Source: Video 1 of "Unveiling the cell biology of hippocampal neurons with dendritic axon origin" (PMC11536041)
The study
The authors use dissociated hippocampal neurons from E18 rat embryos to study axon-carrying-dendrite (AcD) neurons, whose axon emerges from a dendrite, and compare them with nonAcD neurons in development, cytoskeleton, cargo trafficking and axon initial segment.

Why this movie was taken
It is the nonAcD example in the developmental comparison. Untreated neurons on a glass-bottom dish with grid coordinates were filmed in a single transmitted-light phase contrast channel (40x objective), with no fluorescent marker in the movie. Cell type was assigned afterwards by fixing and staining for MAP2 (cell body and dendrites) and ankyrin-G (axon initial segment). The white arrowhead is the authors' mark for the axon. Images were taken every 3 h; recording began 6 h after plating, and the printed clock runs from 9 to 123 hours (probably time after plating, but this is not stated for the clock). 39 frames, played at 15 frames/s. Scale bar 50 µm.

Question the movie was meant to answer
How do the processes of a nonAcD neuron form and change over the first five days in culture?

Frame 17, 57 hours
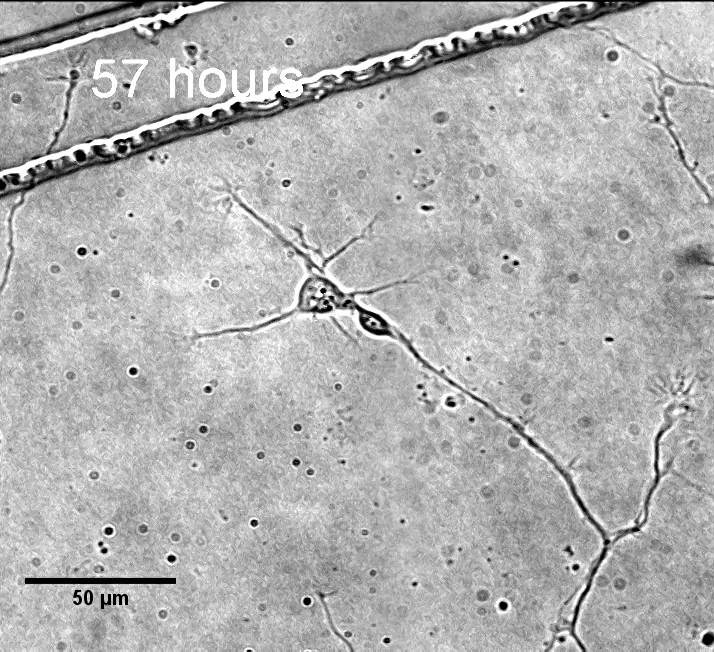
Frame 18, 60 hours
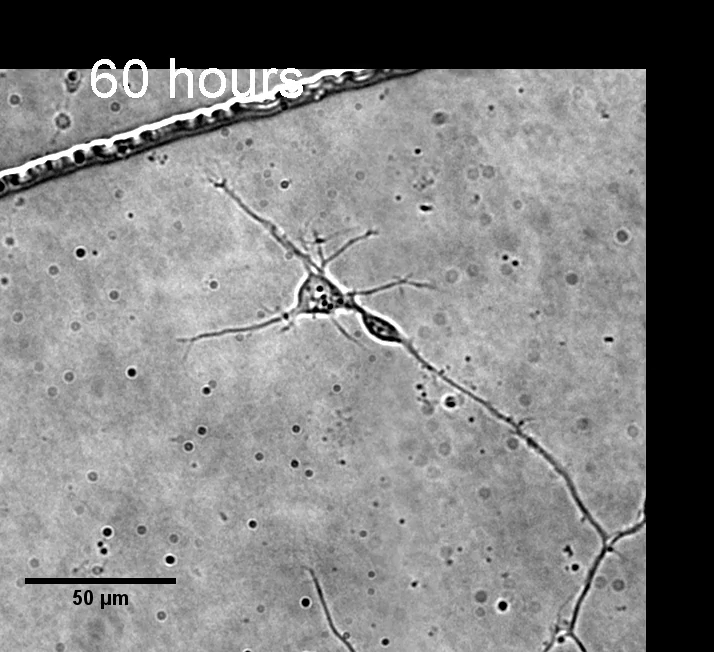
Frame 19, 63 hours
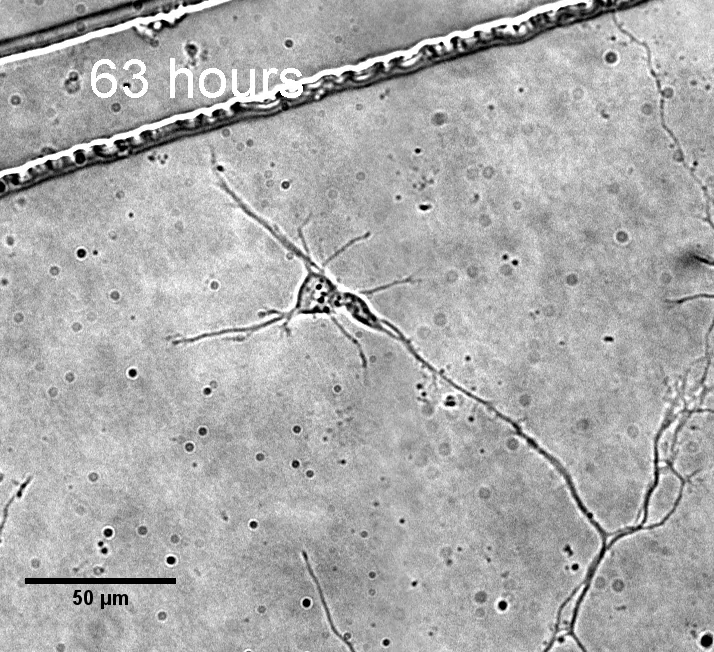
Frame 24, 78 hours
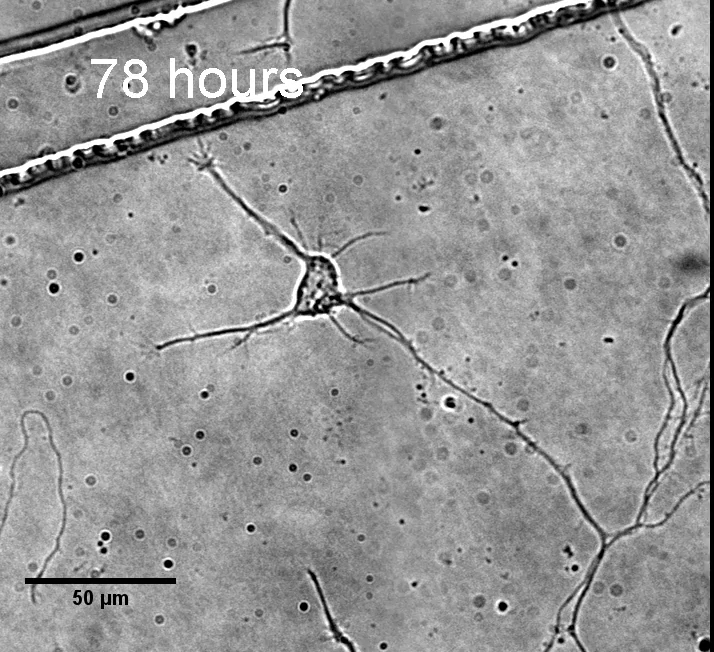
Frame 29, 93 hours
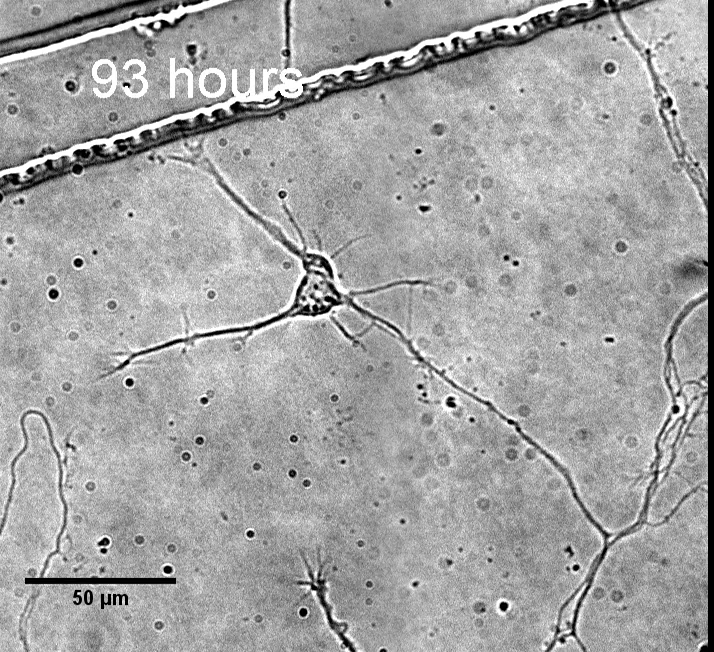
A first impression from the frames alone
A neighbouring cell body shuttles along the axon, passes the stationary marked soma and leaves on the far side. Frames: the neighbour's soma stays put until about 48 h, then moves about 25 µm toward the marked soma in one 3 h step. It becomes spindle-shaped and moves back and forth at the axon's base (51-75 h). A bulge or lobe then changes sides on the marked soma (75-96 h). A separate spindle-shaped body appears beyond it at 99 h, sits near the ridge at 102 h, and is across the ridge by 120 h. The marked soma itself does not shift. Established: saltatory somal translocation along a leading process occurs in migrating neurons, and tangentially migrating interneurons can use axons as a substrate. Inference: a migrating young neuron, or a glial progenitor, used the marked neuron's axon and soma surface as its path. The background treats this culture only as a polarity assay and does not mention migrating cells. Such passage could confuse scoring of axon origin or apparent dendrite growth.

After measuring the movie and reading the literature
Small neighbouring cell migrates past the filmed neuron
In a film meant to show one neuron growing its axon, a smaller neighbouring cell moves alongside that axon, passes over or beside the neuron's cell body during about a day, and leaves on the far side; one apparent branch of the filmed neuron may have belonged to the passer-by.

Nothing in the movie labels membranes, nuclei or cell type, so what the migrant is, whose each process is, and what drives it remain untested. What is seen is the passage.

A small cell beside the filmed neuron's axon stays put until 48 h, then moves 27 µm toward the neuron between two frames, leaving its debris. For a day it is a dark spindle at the axon's base, moving a few micrometres either way. At 75 h it overlaps the filmed cell body as a bulge, first right, then on top; at 96-99 h it slips into the upper-left process; at 102 h it is 38 µm further on, and by 120 h across the grid ridge. The background is stable and the filmed soma shifts by 2 µm at most.

The bulge is about one neighbour in size: 219-241 µm² for both cells apart, mostly 223-237 merged. The test is imperfect, since the filmed soma measures larger afterwards (191-205 against 164-178) and several frames include process bases. The separate spindle before and after is the stronger evidence.

Passage past a stationary soma occurs in 2 of 4 fields, one event each. In Video 3A a spindle cell jumps twice, rests against a neuron and passes it; there a strand already rounds the soma by 63 h, before the cell arrives at 69 h. Video 2 has to-and-fro movement only, and I saw no passage in sampled frames of Video 3B.

Process first, cell body second is the familiar mode of neuronal migration. In Video 1 the same order is inferred: a second strand joins the axon, then a process lengthens on the far side of the soma in line with it. The MAP2 image shows no strong dendrite there, so it may have been the passer-by's. Against this, the neuron already had short upper processes at 9 h, and width and darkness of the process do not settle it: it was as thin at 51-75 h as after the passage. A false dendrite is possible in one of the two events; in Video 3A the migrant ran beside an existing dendrite. Whether the axon is needed as a track is likewise open, since the cell may follow its own process.

A mobile bipolar cell in Video 2 is MAP2-positive, which favours a neuron but is another cell. Fig 1C displays before and after without comment, and the searched text does not discuss migration. Neurophilic migration and saltatory translocation are established. This is a real, ordinary behaviour in an unexpected setting; the filmed cell's classification is safe, because ankyrin-G marks its axon.

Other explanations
1. Different cell beyond the soma; original died or stayed: about 5%. Against: no corpse or extra cell, continuous bulge, roughly additive area, marked soma regains its triangular outline. For: no label, 38 µm gap at 99-102 h, imperfect area sums.
2. Bulge is the marked cell's own lobe or nucleus: about 3%. Against: separate spindle before and after.
3. Glial or oligodendrocyte progenitor: about 20-25%. For: no marker on the migrant. Against: bipolar saltatory behaviour with a long thin trailing strand; MAP2-positive mobile cell in Video 2 (another cell).
4. Passive towing by process tension: about 10% as main cause. Against: reversals and a path round the soma; no force test possible.
5. Upper-left process belongs to the marked neuron and the neighbour crawled along it: about 35% (compatible with passage). For: pre-existing short processes at 9 h; in Video 3A the migrant runs beside a dendrite the large neuron had from 6 h. Against: alignment with the neighbour's strand, weak MAP2 there.
6. Drift, focus, splice: under 1%.
7. Daughter cell of a division: under 2%; no rounding seen at 3 h sampling.

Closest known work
Nearest opened: PMC6243072 (passages), midbrain TH neurons apposed to TmesV axons in rat embryo, called neurophilic/axonophilic migration. Same: neurons moving along other neurons' axons. Differs: in embryo, axon tract, no passage past one soma.
PMC11790904 (passages): leading-process extension then saltatory somal translocation in dissociated olfactory interneurons. Same: mode. Differs: cell type, Matrigel or coated dishes, no neuron crossing.
PMC4338060 (passages): time-lapse of dissociated mouse hippocampal neurons; GAD67 cells under 10%, GFAP glia about 50% (P0). Same: preparation type. Differs: dendrite and Golgi dynamics; no passing cell in the passages read.
PMC4389351 and PMC5167520: not opened, abstract listings only.
Left as new: only the setting, two events of a small cell passing a stationary neuron's soma in a sparse hippocampal polarity assay, and the possible process misassignment in one.

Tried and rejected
Texture segmentation leaked into processes and was dropped. The path-thickness kymograph follows the passage to about 99 h but fails from 105 h through filled loops of another cell's process. Process width and darkness were tried as a test of ownership and do not discriminate. Automatic scale-bar detection in Video 3 failed; distances there use about 0.40 µm/px from the displayed bar and are approximate. Video 3B was checked by eye on 16 frames only. Ten searches gave no direct match.

